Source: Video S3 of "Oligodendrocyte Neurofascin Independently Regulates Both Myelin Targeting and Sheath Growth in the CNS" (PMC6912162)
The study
The authors disrupt Neurofascin B, an adhesion molecule, in zebrafish and ask what it does while oligodendrocytes choose targets and form myelin sheaths.

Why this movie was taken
It is the depleted half of a comparison with control-injected siblings. The embryo was injected at the one-cell stage with a morpholino blocking nfascb translation. Tg(sox10:KalTA4, UAS:mEGFP) puts membrane-tethered GFP (shown in grey) in oligodendrocytes, outlining the cell body, processes and sheaths; axons and neurons are not labelled by it. Single panel: live, anaesthetised embryo, spinal cord in lateral view, anterior left, dorsal up, imaging begun at about 2.5 days post-fertilization. Frames are confocal z-stacks, probably shown as maximum projections. The printed clock runs 00:00 to 08:37, read as hours:minutes, about 11 min per frame (methods: 10 to 12 min). No scale bar is visible in the frames supplied.

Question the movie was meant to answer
How do the processes of an oligodendrocyte lacking Neurofascin B behave over time, and what do they form, where and when?

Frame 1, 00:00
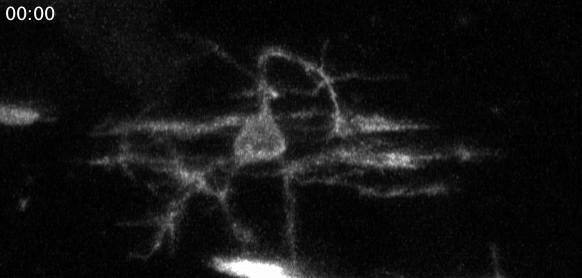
This oligodendrocyte has already moved from exploring its surroundings to laying down early sheaths, while part of its arbor is still searching. In the zebrafish spinal cord, an oligodendrocyte normally sends out many fine processes that touch axons and retract or stay. The contacts that stay spread into flattened membrane, extend along the axon and wrap it, mostly within a few hours of the first sheath forming, while neuronal cell bodies are largely spared. Neurofascin B is an adhesion molecule at the oligodendrocyte surface that could help membrane recognise and hold the right partner. The morpholino lowers its production, so the movie asks which contacts are kept and what the membrane becomes without it.

Membrane-tethered GFP shows several broad, tapering segments running along the anterior-posterior axis on both sides of the soma, as expected for membrane spreading along axons, although the axons are unlabelled. One process arches dorsally from the soma and descends into such a segment, probably the stalk feeding that sheath. The segments' uneven, diffuse edges suggest loose, immature membrane. Ventrally and dorsally, thin branched processes without sheaths are probably still sampling targets. One frame cannot show whether depletion has altered any of this.

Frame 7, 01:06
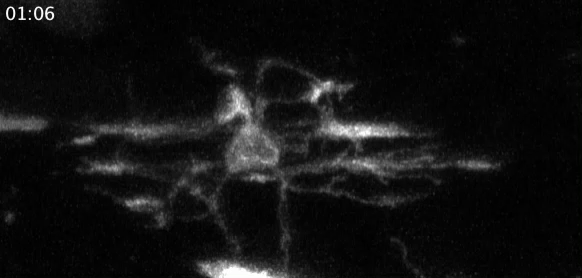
The oligodendrocyte is consolidating some contacts while withdrawing others, so losing Neurofascin B has not stopped it from selecting processes or building sheath-like membrane. The posterior dorsal segment becomes brighter and more sharply bounded by about 00:44–00:55, as expected if membrane is being added or wrapped around an axon. Its arching stalk thins but persists, consistent with the earlier reading that it feeds this segment. A fine posterior process shoots far along the cord at 00:22 and its far end then pulls back, but its shaft is kept. Membrane swells on it at 00:44 and by 00:55–01:06 forms a short lengthwise segment, the farthest posterior one, so a probing process has probably held an axon and begun a new sheath. The anteroventral branches prune back more fully, also leaving a short lengthwise segment.

Beside the dorsal side of the soma, bright membrane appears at 00:33 and broadens by 01:06 into a curved patch, unlike the straight segments. It could be spreading over a rounded, unlabelled partner such as a neuronal cell body, but a folded process or overlapping membrane in the projection would look similar. Whether it persists and closes into a ring will help decide.

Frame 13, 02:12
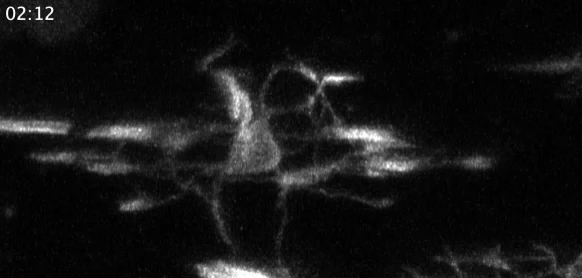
The oligodendrocyte is turning a searching process tip into a new sheath, so with Neurofascin B reduced it can still start one. At the end of the dorsal arching stalk, membrane bunches into a spiky cluster at 01:17, collapses to a small tip by 01:39, then lies along the cord as a straight segment that lengthens from 01:50 to 02:01 and persists. Probably the tip sampled several partners before one axon held it. The same branch point still links to the older posterior sheath, so one stalk appears to supply both. A second segment is gathering at the soma's base, where a thin bright line at 01:28 thickens posteriorly by 02:01–02:12.

Fine processes between soma and the posterior dorsal sheath disappear as ventral branches simplify and posterior segments brighten, as expected when unstabilised contacts are pruned. An anterior segment, perhaps a neighbour's, advances toward this cell's sheath, leaving a narrow gap.

The curved patch persists and lengthens dorsally into a broad strap with bright edges. Persistence makes a transient fold less likely, but without a closed ring its partner remains unknown.

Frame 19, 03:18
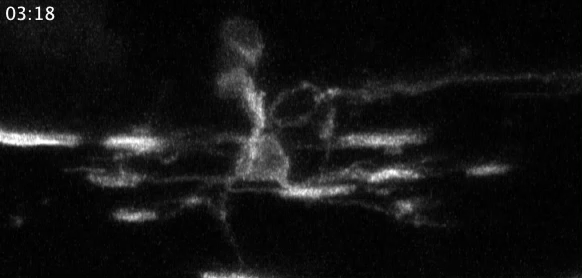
The oligodendrocyte is spreading membrane over rounded dorsal targets while abandoning the small sheath it had just begun. The strap beside the soma swells into a rounded cap by 02:45. A second patch appears beyond it at 02:56 and broadens into an oval with a brighter curved edge by 03:18. Two successive rounded profiles fit membrane covering neuronal cell bodies better than axons, which is what weakened target recognition could produce. The partners are unlabelled, however, and an unwrapped lamella remains possible.

The new dorsal segment was not stable as I suggested: it shortens by 02:34, thins by 02:45 and is gone by 02:56. Oligodendrocytes not depleted of Neurofascin also lose most immature ensheathments (PMC10198724), so depletion need not be the cause. A long fibre with a broad, splayed leading end reaches this region from the posterior around 02:34 and may have disturbed the contact. It is probably a sensory axon: sox10-driven Gal4 also labels dorsal root ganglion neurons, whose first axons enter the cord at 48–72 hours (PMC9207214). Membrane from the same branch point turns ventrally instead, then shrinks by 03:18, while the older posterior sheath persists.

The posterior ventral process withdraws after 02:56, and the membrane at the soma's base compacts into a bright sheath. Lengthwise sheaths elsewhere hold, so axon wrapping continues alongside.

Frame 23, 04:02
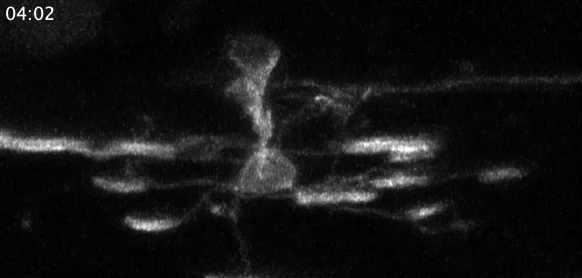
The oligodendrocyte is now maturing its axonal sheaths while concentrating its dorsal lamella on one target. The two dorsal profiles develop differently: the far one opens into a cup, with bright edges flanking a dim centre by 04:02, while the near one shrinks to a triangular flap on the strap, still set off from the cup by a waist. The cell is probably keeping the far target and drawing membrane back from the near one. The cup fits membrane around an unlabelled cell body, probably a neuron, but there is still no closed ring, so an open lamella remains possible.

Behind it, fine processes collapse from a loop into a bright knot by 03:29 and loosen by 03:51. They mingle there with the long fibre's splayed leading end, which has passed the strap by 04:02, so some of the filaments reaching anteriorly may be the fibre's. The ventrally directed membrane fades by 03:51, yet the posterior dorsal sheath brightens and holds. A faint process runs to that sheath from the soma, so the arching stalk is probably not its only supply, as I had assumed.

Anteriorly, this cell's sheath and the presumed neighbour's close their gap between 03:51 and 04:02, as if meeting on one axon, although overlap in projection is possible. Ventrally, loose membrane thins into smooth stalks serving compact sheaths, so depletion has not prevented sheath consolidation.

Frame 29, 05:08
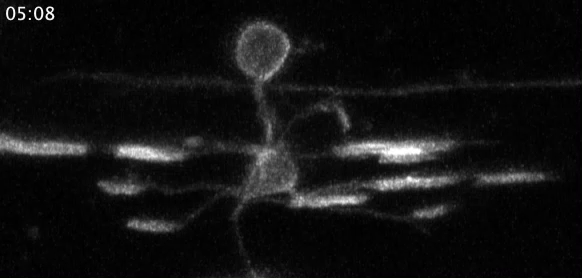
The oligodendrocyte has enclosed a rounded dorsal target, the strongest evidence so far that its membrane is ensheathing a cell body, probably a neuron's. The cup becomes a nearly complete ring by 04:24, as the flap on the near side disappears, and from 04:57 to 05:08 membrane GFP outlines it without a break. It is about as wide as the oligodendrocyte's soma. The centre stays roughly half as bright as the rim, far above the background, so the membrane probably forms a shell over the target. The open-lamella reading now looks unlikely, although a balloon-like swelling remains possible because the partner is unlabelled. The connecting membrane narrows into a stalk, much as it does behind consolidating sheaths, so wrapping appears to proceed even on this apparently wrong target.

Axonal sheaths mature too: the posterior ones lengthen, the farthest clearly by 05:08, so depletion has not blocked elongation. A bright strip beside the stalk peaks near 04:24 and is gone by 05:08, while the posterior dorsal filaments bunch against the long fibre, then prune to one hooked process. The fibre itself advances anteriorly past the cell by roughly two soma widths an hour, thin and straight behind a splayed front, as a growing axon would, and it is not ensheathed.

The anterior sheaths are separated again by 05:08, so their earlier meeting was temporary or only overlap.

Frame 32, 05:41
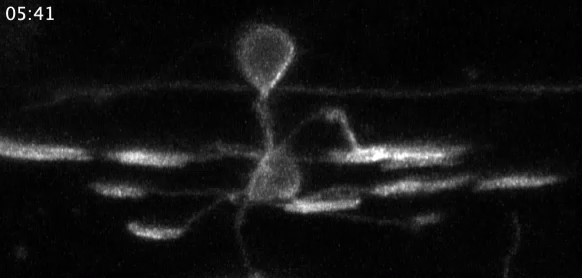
The oligodendrocyte is holding its cell-body-like wrap. The GFP-outlined ring stays closed for another half hour on its tapered stalk, and the small wisp on its posterior side disappears by 05:30. That stability makes a transient swelling less likely and fits membrane around a neuronal cell body, though the partner is still unlabelled. It does not yet show that correction fails: most wild-type fish also have cell-body wraps at 3 days, and these mostly disappear over the following day (PMC6805957). Low Neurofascin B may have made this contact more likely to form.

The surviving hooked dorsal process reaches down towards the posterior dorsal sheath, nearly touching by 05:19 and visibly meeting it by 05:41. It may be joining that sheath or testing the same axon, although overlap in projection is possible. Since the sheath stayed bright while the hook ended short of it, the thin process from the soma was probably sustaining it.

Most axonal sheaths hold, but the small posteroventral one dims, perhaps an early sign of withdrawal. A fine ventral process appears farther posterior at 05:41, its owner unclear.

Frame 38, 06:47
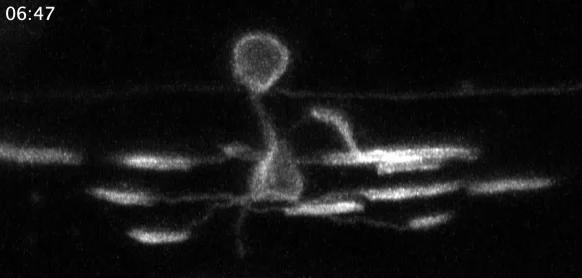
The oligodendrocyte is stabilising what it has built, including the cell-body-like wrap, and withdrawing a remaining exploratory process. The GFP-outlined ring becomes rounder and more evenly bounded, with no sign of release. It has stayed closed for nearly two hours at an almost constant size, which fits a shell around a solid partner better than a changing balloon, although its neuronal identity is still inferred. This is too short to tell whether the contact would later be corrected.

The soma's ventral process, which reached out of view at 05:41, ends in a swollen tip by 06:36 and is shorter at 06:47, probably a failed contact being retracted. The separate posterior ventral process is gone after 05:52.

The hooked process thickens and stays joined to the posterior dorsal sheath while its link to the soma fades almost to invisibility, so true joining is likelier than brief testing. That sheath's main strip shows two parallel lines by 06:14, which could be the two edges of one tube. The stepped strip below it, there since about 03:07–03:40, persists, suggesting a neighbouring axon wrapped side by side or overlapping membrane. The small posteroventral sheath brightens by 06:03 and persists, so its earlier dimming was not withdrawal.

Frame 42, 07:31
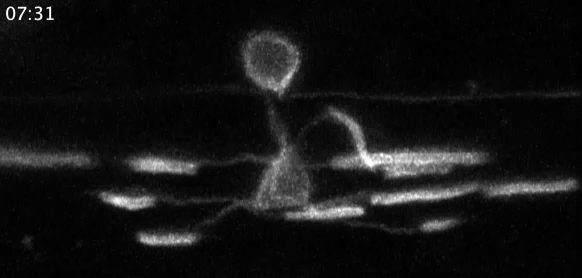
The oligodendrocyte has nearly finished pruning and is settling into a pattern of compact sheaths on thin stalks, with the cell-body-like wrap kept alongside them. Its ventral process shortens by 06:58 and is gone by 07:09, as expected for a failed contact. A small knob on the process to the anterior dorsal sheath shrinks over the same period, leaving a smooth connecting stalk by 07:31.

The GFP-outlined ring has stayed closed for well over two hours while its stalk thins, much as the axonal sheaths' stalks did. The cell thus appears to handle this target as it handles an axon, although the target's neuronal identity is still inferred.

The hooked process remains tied to the soma by a very fine arch, clear again at 07:31, so it is probably a thinned supply stalk rather than a detaching process.

The farthest posterior sheath extends slightly and the narrow gap between it and the middle posterior sheath begins to fill, as if the two were meeting on one axon, while the middle anterior sheath becomes more compact. Maturation on axons therefore continues, and no new wrapping begins.

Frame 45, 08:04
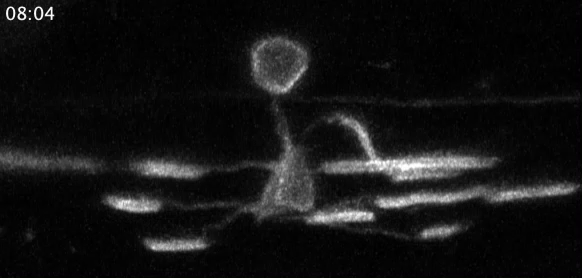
The oligodendrocyte has stopped choosing targets and is redistributing membrane along those it has. The posterior dorsal sheath adds length mainly at its end nearer the soma, while its far end holds. That end already overhung the hooked stalk's attachment; the overhang grows by about half between 07:31 and 08:04 and fills in more evenly. It probably advances along the same axon, so sheath growth is not limited to the far tips and survives low Neurofascin B.

The sheath at the soma's base only fluctuates. Its soma-side end, which had reached forward by 07:31, draws back by 07:53 to about where it lay before and keeps a thin link to the cell at 08:04, while its far end barely moves. Small reversals like this suggest that the membrane margin is still mobile on a sheath of settled length.

The GFP-outlined ring stays closed, and its lower pole rounds off above a still thinner stalk. This cell-body-like wrap therefore remains connected and unreleased, although its neuronal partner is inferred. The hook's fine arch to the soma also persists, supporting its role as a supply stalk.

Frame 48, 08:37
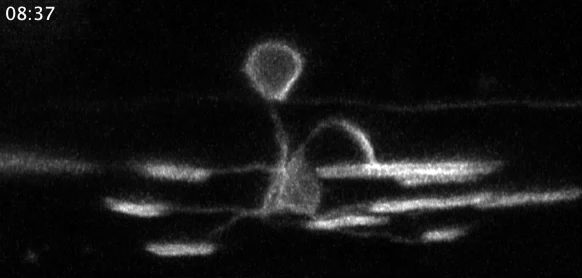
The oligodendrocyte ends the movie with a stable mixed output: compact sheaths, presumably on axons, plus one cell-body-like wrap that it has not released. The GFP-outlined ring has stayed closed for over three and a half hours at nearly constant size. Its lower pole becomes pointed from 08:26, giving a teardrop by 08:37, much as it was around 06:00, so the rounding I described earlier was not lasting. Membrane at the stalk junction is probably flexible or under slight tension, but nothing detaches.

Sheaths are still adjusting. The one at the soma's base, whose far end had barely moved, extends posteriorly by 08:37. The gap between the middle and farthest posterior sheaths is now almost filled, so the two look continuous. In the posterior dorsal sheath, the lower strip's soma-side end draws back while the main strip holds its length, which favours separate wraps over one folded membrane. The main strip is about half as long again as at 05:08, whereas the two upper anterior sheaths have hardly lengthened, so growth differs between sheaths of one cell. The hook is now a continuous arch to the soma, supporting its role as a supply stalk.

Neurofascin B depletion therefore leaves wrapping and elongation possible. Whether it weakened target choice in this cell needs the control comparison and a labelled partner, because wild-type oligodendrocytes sometimes wrap cell bodies too (PMC5912901).

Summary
An oligodendrocyte samples targets with many processes, keeps few contacts, and converts those into sheaths fed by thin stalks. Despite Neurofascin B depletion, this cell did much of that. At 00:00 membrane GFP showed loose lengthwise segments among branched searching processes. By 03:18 the cell had pruned most branches and begun more segments: the farthest posterior one at 00:44, an anteroventral one by about 01:06 and one at the soma's base from about 01:28. A further dorsal one appeared around 01:50 and was lost by 02:56.

Meanwhile, curved membrane appeared dorsal to the soma at 00:33 and a second rounded profile beyond it at 02:56. The near one shrank to a flap and disappeared by about 04:24, while the far one opened into a cup by 04:02, was a nearly complete ring by 04:24 and was closed by 04:57–05:08. This soma-sized shell kept its size until 08:37 on a thinning stalk, its lower pole alternating between pointed and round. It probably surrounds a neuronal cell body.

The last failed ventral process was gone by 07:09. By the end about eight compact sheaths, presumably on axons, remained; some posterior ones were still growing while the upper anterior ones had almost stopped. The wrapping machinery clearly works with low Neurofascin B; weaker target choice is a plausible reading that one cell cannot prove.

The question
The processes explore, retract and form lengthwise sheaths on both sides of the soma, and one forms a cell-body-like wrap dorsally. Some sheath precursors are present at 00:00, others form by about 02:12, and most are compact by 05:08. The rounded wrap develops from 00:33, closes by 05:08 and is not released before the end (05:08, 07:31, 08:37).

The movie answers the descriptive question clearly for this cell, but the role of Neurofascin B only partly. The partners are unlabelled, knockdown is not shown, and there is one cell without its control. In the study's other movies, another cell, presumably depleted, makes a lasting stalked wrap, whereas in sampled frames a wild-type and a presumed control cell do not. In other work, nfascb mutants have more cell-body wraps, and labelled neurons in mutants of this adhesion system confirmed such partners; most wild-type fish also have some at 3 days, largely gone by 4 days (PMC6805957). About one in nine wild-type oligodendrocytes had one (PMC5912901). This movie ends before 3 days, so it cannot show whether the wrap would be corrected. Frequency and later fate need comparing.

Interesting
1. Two posterior sheaths, separated at 03:18, nearly touch by 05:08 and look continuous by 08:37. They could share an axon and be closing a future nodal gap, or merely overlap. Confidence in the narrowing is high; in a shared axon, low. Label single axons and nodal proteins, and compare gaps with controls.

2. The dorsal arch appears to feed the posterior sheath at 00:00, ends short of it at 05:08, and meets it from 05:41, away from its ends. One sheath may be able to lose and regain a supply process. Confidence is moderate, since a fine link, hinted at 04:57, could persist undetected. Photobleach the sheath or cut one stalk and follow membrane delivery.

3. A long dorsal fibre advances past the cell from posterior to anterior, arriving near 02:34 and leaving the field by about 06:03, behind a splayed front at roughly two soma widths an hour. It is probably an ascending sensory axon, since sox10-driven Gal4 also labels dorsal root ganglion neurons (PMC9207214). The cell's dorsal filaments bunch against it around 04:13–04:46, then withdraw, perhaps a sampled axon that was not wrapped. Confidence is moderate in its identity and low in true contact. Trace it to its soma, add a neuronal marker and inspect single planes.

